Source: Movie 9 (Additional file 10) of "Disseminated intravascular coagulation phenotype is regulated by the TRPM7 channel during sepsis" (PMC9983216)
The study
The authors ask whether the ion channel TRPM7 takes part in blood clotting during endotoxemia, using cultured endothelial cells, mice, rats, zebrafish larvae and patient blood. In the zebrafish part, larvae receive saline or endotoxin (LPS) in the heart, with or without interference with TRPM7.

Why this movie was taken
It appears to be the saline condition without drug in a set of four that also tests endotoxin and the TRPM7 inhibitor FTY-720. The larva is Tg(fli1:eGFP)y1, injected at 4 days post fertilization with 20 nL of saline. Green marks endothelial cells (vessel walls) and platelets (thrombocytes). Single-panel confocal time lapse of a segment of the caudal vein above the midgut. The methods give one image every 2 s for 60 s, about 24 h after injection; this file has only 14 frames, so its true timing is uncertain. No clock or scale bar is visible. The caption matches that of an earlier saline movie, and some captions in the series disagree with the text.

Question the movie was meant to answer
How do labeled platelets behave in this vessel segment after a saline injection, for comparison with the other treatments?

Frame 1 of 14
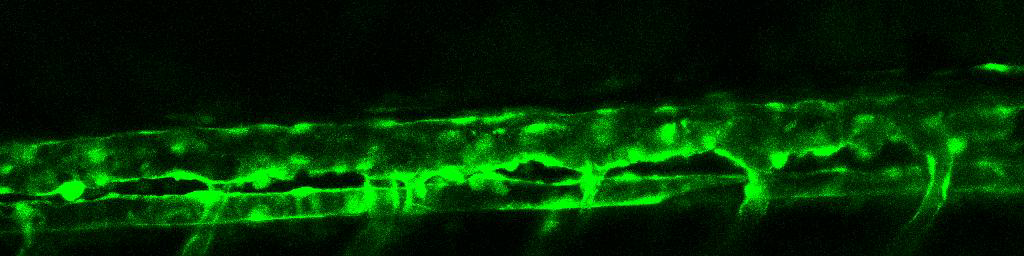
The larva's trunk circulation is a set of endothelial tubes carrying blood, and fli1:eGFP marks both the vessel walls and, according to the study, the thrombocytes, the nucleated fish counterparts of platelets. A healthy endothelium keeps its surface non-adhesive, so thrombocytes should be carried past with few lasting contacts. Endotoxin is known to push endothelium toward an adhesive, procoagulant state, and the study asks whether TRPM7, a divalent-cation channel fused to a kinase, takes part. This larva, apparently saline without inhibitor, should supply the baseline.

The endothelium now forms a continuous wide vessel beside a narrower channel that may be the aorta. The authors call the wide one the caudal vein; lying above the gut, it would usually be called the posterior cardinal vein, the vein that gives rise to gut vessels (PMC13511000). Side branches at fairly regular intervals, probably intersegmental vessels, run away from the pair. Wall cells are thin along most of their length and thicken into bright swellings, likely around nuclei and at branch junctions. The dark gaps between the two channels are unlabelled tissue.

Within the wide lumen, rounded, soft-edged bodies lie scattered, and no mass of them plugs the vessel. They could be thrombocytes, or endothelial cell bodies on the near or far wall. A still cannot tell flowing from attached cells; bodies that change place between frames will be the circulating ones.

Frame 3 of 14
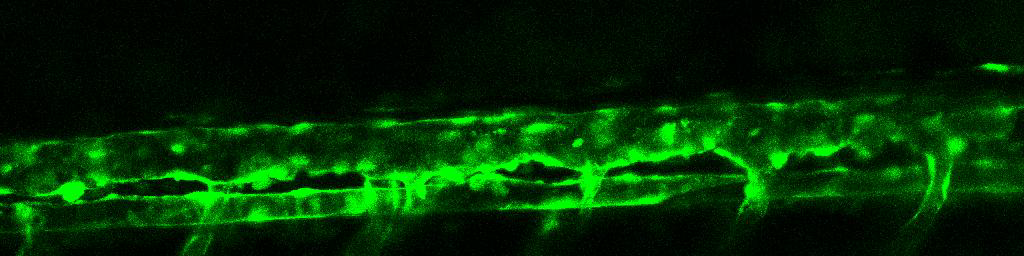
Blood is carrying single labelled cells through the wide vessel, and they do not stay long. Between the two frames shown, a sharp-edged oval cell stood out near the wall facing the narrower channel and was gone one frame later. A dim small body lay almost at that spot in the first frame, so this may be one cell that paused briefly and came into focus, or two cells in succession. A similar small oval cell now lies in mid-lumen farther along, near a branch junction, with a fainter one beyond it; neither was at that spot one frame earlier. They are probably thrombocytes, although fli1:eGFP can also mark other blood cells.

The narrower channel showed thin, faint slanted streaks in the two earlier frames, gone now, so blood cells probably move through it as well. Sampling is too sparse to match cells or to give flow speed or direction, and slanted shapes may partly reflect movement during the scan.

Most of the rounded bodies noted earlier keep their places, so they are more likely endothelial cell bodies on the vessel wall, though firmly attached thrombocytes would look the same. No new cell has lodged and no cluster has grown, consistent with a non-adhesive endothelium over this short interval.

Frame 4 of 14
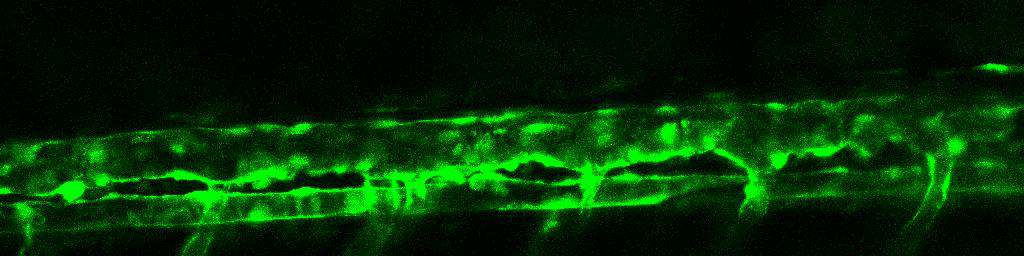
Flow keeps clearing labelled cells from this segment. The sharp oval cell that lay in mid-lumen near the branch junction has left without a remnant, and the fainter one beyond it is gone too. Neither made a contact that outlasted one frame interval, as expected of unactivated thrombocytes passing a non-adhesive endothelium, although a cell that merely left the focal plane would also vanish.

A dimmer small oval body now lies in the wide lumen beside a group of persistent rounded bodies, where none was distinct before. It could be another passing thrombocyte or the start of an attachment; only its persistence would separate these, and it cannot be matched to the cell that left.

The elongated body near the outer wall and the rounded bulges along the narrower channel hold position, supporting their reading as endothelial cell bodies. No aggregate is forming around them, and the vessel shows no narrowing.

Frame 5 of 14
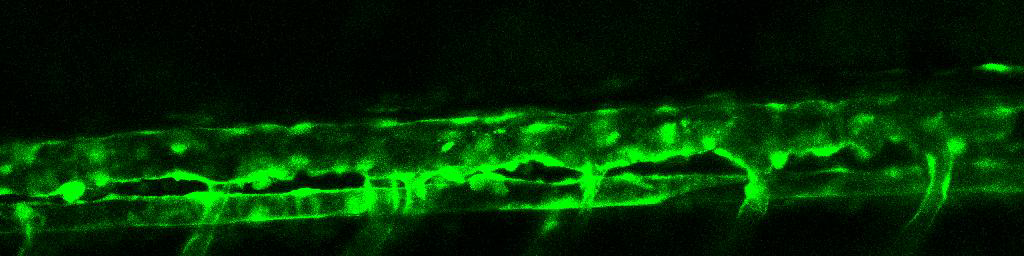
Circulation is still delivering single labelled cells rather than building a clot. Two compact, sharp-edged ovals now stand out in the wide vessel, well separated: one in the lumen opposite a branch junction, and one near the group of persistent rounded bodies.

The second may not be a new arrival. A dimmer oval lay about one cell width away in the previous frame, and that spot is now empty. A single cell that crept along or paused on the wall while coming into focus would explain this, and so would one cell leaving as another arrived. If it was one cell, its displacement argues against firm attachment.

The oval opposite the junction lies slightly offset from a dim patch that is still partly visible, so a passing cell over an out-of-focus wall cell is more likely than that cell brightening. A brief attachment remains possible until the next frame.

The narrower channel again shows a slanted streak beside its inner wall, perhaps a blood cell smeared as it moved during the scan, which fits a perfused channel. The endothelial outline and its bright swellings hold still, and nothing narrows the lumen.

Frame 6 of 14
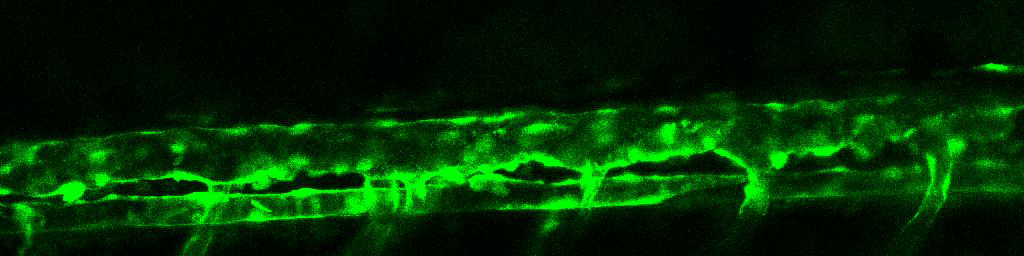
Flow has cleared both sharp ovals of the previous frame. The one opposite the branch junction is gone while the dim patch it overlapped remains, which supports a passing cell, probably a thrombocyte, over an out-of-focus wall cell. The one near the group of persistent rounded bodies, which may have lingered for two frames, has also left, so any hold was short.

New cells arrive meanwhile. A slanted oval crosses the far stretch of the wide vessel, and a dim small body appears beside a fixed round body nearer the other end. A compact round body beside the large persistent one keeps its place, and a fainter elongated one now lies just beyond it. The compact one could be a wall cell or a tethered thrombocyte; the elongated one could be in transit. Two neighbours do not make an aggregate, and the surrounding lumen stays open.

The narrower channel has lost its earlier streak, and a sharper slanted one appears in a distant stretch of it, with a dim rounded body near a side branch. These transient signals strengthen the case that blood cells move through this channel too. The endothelium is otherwise unchanged, with no sign of clot growth.

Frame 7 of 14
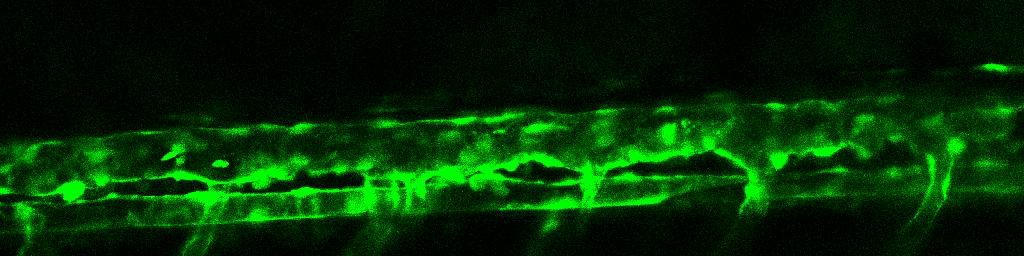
Blood flow brings two fresh labelled cells into the wide vessel, again singly. One compact oval lies free in mid-lumen opposite a branch junction; the other, elongated and slanted, meets a diffuse body that was already there. They are probably thrombocytes. The second may be touching a wall cell or a tethered thrombocyte, or simply passing at another depth, so its overlap is not yet evidence of adhesion. A small body just beside it, dim one frame earlier, is now compact and much brighter at nearly the same place. It may be a cell that paused and came into focus, or a second cell passing the same spot, so it is too ambiguous to call an attachment.

In the narrower channel, the slanted streak has gone while the bulge on the wall beneath it stays, as expected if a blood cell passed a fixed endothelial cell. That streak and the new slanted cell tilt opposite ways. If movement during the scan caused both tilts, flow in the two channels runs in opposite directions, fitting an artery-vein pair, but cell orientation could also explain it.

The persistent bodies farther along hold still, and no aggregate is growing.

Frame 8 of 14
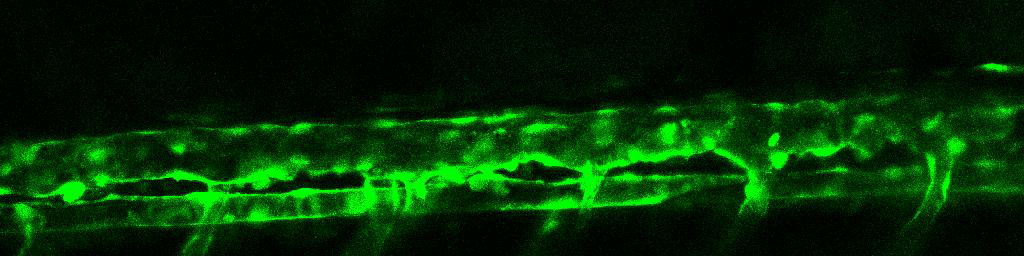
Flow has cleared both labelled cells that had just entered the wide vessel, so neither the free oval in mid-lumen nor the slanted cell made a lasting contact. The diffuse body that the slanted cell overlapped remains in place, which favours a passing cell, probably a thrombocyte, over a fixed wall cell. The small body beside them, possibly one cell seen in two frames, has also gone, so it was no lasting attachment, though it may only have left the focal plane.

The blood meanwhile brings another sharp, slanted oval into the wide vessel, right beside a persistent round body near a distant branch junction. It could be passing or making contact; two neighbouring bodies are not yet an aggregate. In the narrower channel, a compact round body appears by the outer wall, near a fixed bulge. It is probably a blood cell, and its lack of streaking could mean slower movement near the wall or brief arrest.

The endothelium is unchanged and nothing accumulates where cells were cleared, consistent with a non-adhesive wall.

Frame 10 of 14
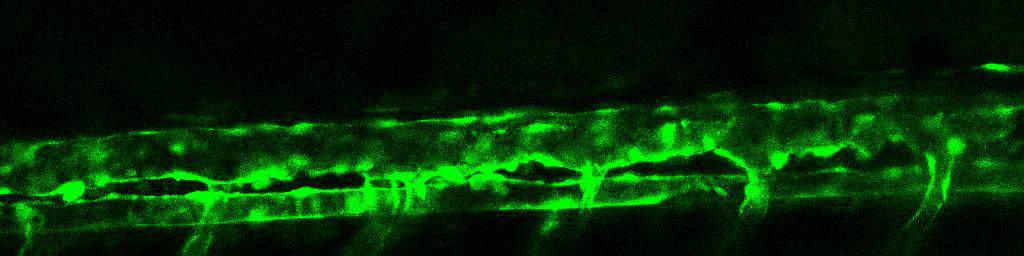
Flow keeps the segment clear: the slanted oval beside the persistent round body near the distant branch junction has gone, while its fixed neighbour stays, so no two-cell aggregate formed. Two more ovals, probably thrombocytes, came and went within the wide vessel during this interval. One overlapped a diffuse wall body that remained unchanged after the oval left, again favouring passage over adhesion. A dim, round body now lies near the inner wall, perhaps a blood cell in slow near-wall flow.

The compact round cell in the narrower channel may have behaved differently. A similar cell lay almost at the same spot one frame later, slightly farther from the outer wall, then disappeared. If it was one cell, it probably paused or rolled briefly before release; two cells passing in succession could look the same. A slanted pair of short streaks, one of them bright, now lies farther along this channel, tilted opposite to the ovals in the wide vessel, which again fits opposing flow without proving it.

Wall cells hold position and nothing accumulates, as expected of an unactivated endothelium.

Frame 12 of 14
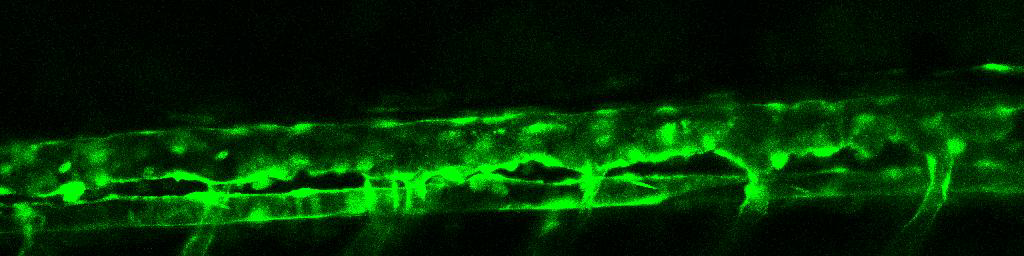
Blood keeps delivering labelled cells singly, and most still leave within one frame interval. Two ovals, probably thrombocytes, came and went in the wide vessel, one of them close to the wall facing the narrower channel. One possible exception lies in mid-lumen: a compact cell appeared between the two frames shown, and a sharper, slanted oval now sits about one cell width nearer that wall. A single slow or briefly tethered cell could explain this, but so could two cells passing in succession.

Another oval has arrived beside the large fixed wall body; proximity alone is not adhesion. A dim, round body near the inner wall vanished, and a similar one now lies a short distance along it, perhaps a weakly labelled blood cell moving slowly in near-wall flow.

The narrower channel lost its paired streaks and gained new ones with the same tilt, opposite to the wide-vessel ovals. That repetition strengthens the case for opposing flow. No aggregate forms, and the endothelium is unchanged.

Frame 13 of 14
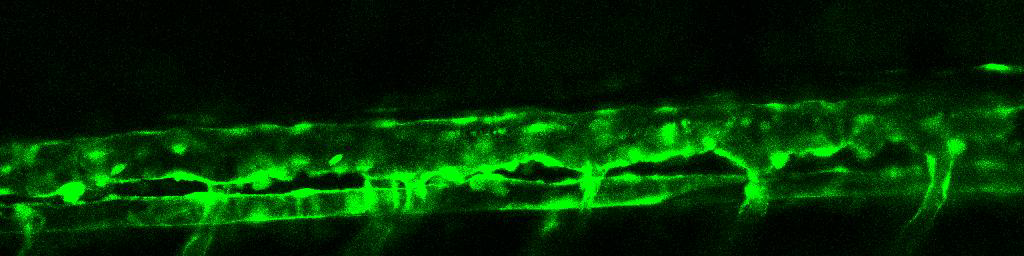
Flow has now removed the mid-lumen cell suspected of lingering: its sharp oval is gone and nothing remains there. If it was tethered, the hold was weak and brief, not the firm adhesion that seeds a clot; two cells passing in succession still fits too. The oval beside the large fixed wall body has also left, so that closeness was not capture.

Two slanted ovals, probably thrombocytes, now lie elsewhere in the wide vessel, one beside a fixed round body on the inner wall. They could be the departed pair carried along, but their spacing has changed and fresh arrivals are equally possible, so they give no reliable speed or direction. The dim body near the inner wall has faded to haze, more like a drifting blood cell than an attachment.

A long way along the vessel, two small round bodies have appeared close together in the lumen, about two cell widths apart, where nothing lay before. They may be two cells travelling near each other; their gap and their dimness do not make them an aggregate.

In the narrower channel the sharpest streak has cleared. The endothelium holds its shape and no aggregate forms.

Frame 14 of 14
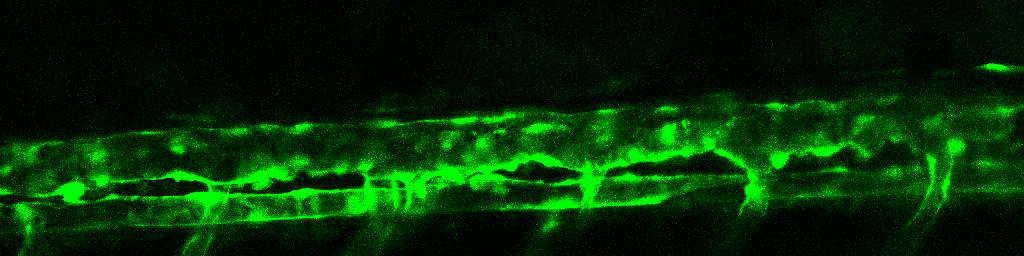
Flow clears both slanted ovals, probably thrombocytes, that lay in the wide vessel one frame earlier, and the close pair of small round bodies farther along as well. The oval beside a fixed round body on the inner wall leaves that body and its neighbour in place, so its closeness was passage or a very brief contact, not firm adhesion. The pair's disappearance likewise argues against a two-cell aggregate held on the wall.

A few soft round bodies now stand out in the lumen near the middle of the segment, one slightly displaced from an earlier diffuse patch. They may be slowly moving blood cells, or wall cells seen at a slightly different depth; with no later frame, their persistence cannot be tested. A faint slanted streak in the narrower channel shows that cells probably still pass there.

Across the movie, sharp labelled cells mostly arrived singly and left within one frame interval. A few may have stayed for two frames, none for three, while the endothelium kept its shape and no aggregate grew. This suits a saline baseline with a non-adhesive wall. Sparse sampling could miss brief tethering, the fixed round bodies could still include attached thrombocytes, and this movie alone says nothing about TRPM7.

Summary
Blood flows through two neighbouring endothelial tubes, a wide one that is presumably the caudal vein (over the gut, usually named posterior cardinal vein) and a narrower one that may be the aorta. Both carry fli1:eGFP-labelled cells, probably thrombocytes, past a wall that keeps its shape and spacing throughout. Timing is known only by frame number.

In frame 1, rounded bodies lie along the wide vessel, and most stay put to frame 14, so they are probably wall cells. Labelled cells appear at about three or four per frame over both channels, well separated, with two sharp ovals in the wide vessel in frame 5. Most are gone by the next frame, including the two that arrive in frame 7. Cells that overlap or neighbour fixed bodies (frames 7, 9 and 13) leave them unchanged. Slanted streaks cross the narrower channel from frame 1 on.

Possible short delays occur in the wide vessel (frames 1–2, 4–5, 6–7 and 11–12) and in the narrower channel (frames 8–9), but each spot clears by the following frame. By frame 14 no new stable body has been added, no aggregate has grown and neither channel has narrowed. A non-adhesive endothelium would explain this, although adhesion molecules were not imaged.

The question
After the injection, presumably saline, labelled cells mostly pass through singly without lasting attachment or clustering. Frames 5–8 show this best, with repeated arrival and clearance, and frames 12–14 show cells beside fixed bodies leaving without residue.

The movie answers the question partly. It shows no growing clot, but the sampling cannot exclude tethering shorter than a frame interval, and some fixed round bodies could be thrombocytes attached before recording began. The label does not separate thrombocytes from other fli1-positive cells, and the treatment assignment is itself uncertain. As one larva, it is a plausible baseline, but it cannot show an endotoxin or TRPM7 effect. In the companion endotoxin movie (Additional file 11), labelled cells also come and go and no plug builds up, so the absence of a clot does not by itself set this larva apart.

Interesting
1. Streaks in the narrower channel tilt opposite to ovals in the wide vessel: all ten measurable elongated signals in the narrower channel tilt one way, and 30 of 34 in the wide vessel tilt the other. This could report opposing arterial and venous flow sheared by the scan. I am moderately confident; cell orientation could also explain it. Reversing the scan direction, or imaging at hundreds of frames per second, would test it.

2. A few cells may linger for two frames. Five of 49 labelled signals have another within about one cell width in the next frame, against about two expected if the frames were shuffled, and none lasts a third frame. Resting endothelium may allow brief tethering, or slow near-wall flow may delay cells. My confidence is low, because the excess is small and depends on the detection distance, and successive cells fit too. Fast tracking, with and without blocking platelet adhesion receptors, would separate these.

3. Many round bodies stay fixed in or over the wide vessel. They are probably endothelial cell bodies, but could be attached thrombocytes or blood progenitors. My confidence in their identity is moderate. A cd41 (itga2b) reporter, which marks thrombocytes in larvae of this age (PMC7826895), an endothelial nuclear marker and z-stacks would identify them, and would show whether a count of fixed bodies overstates adhesion.

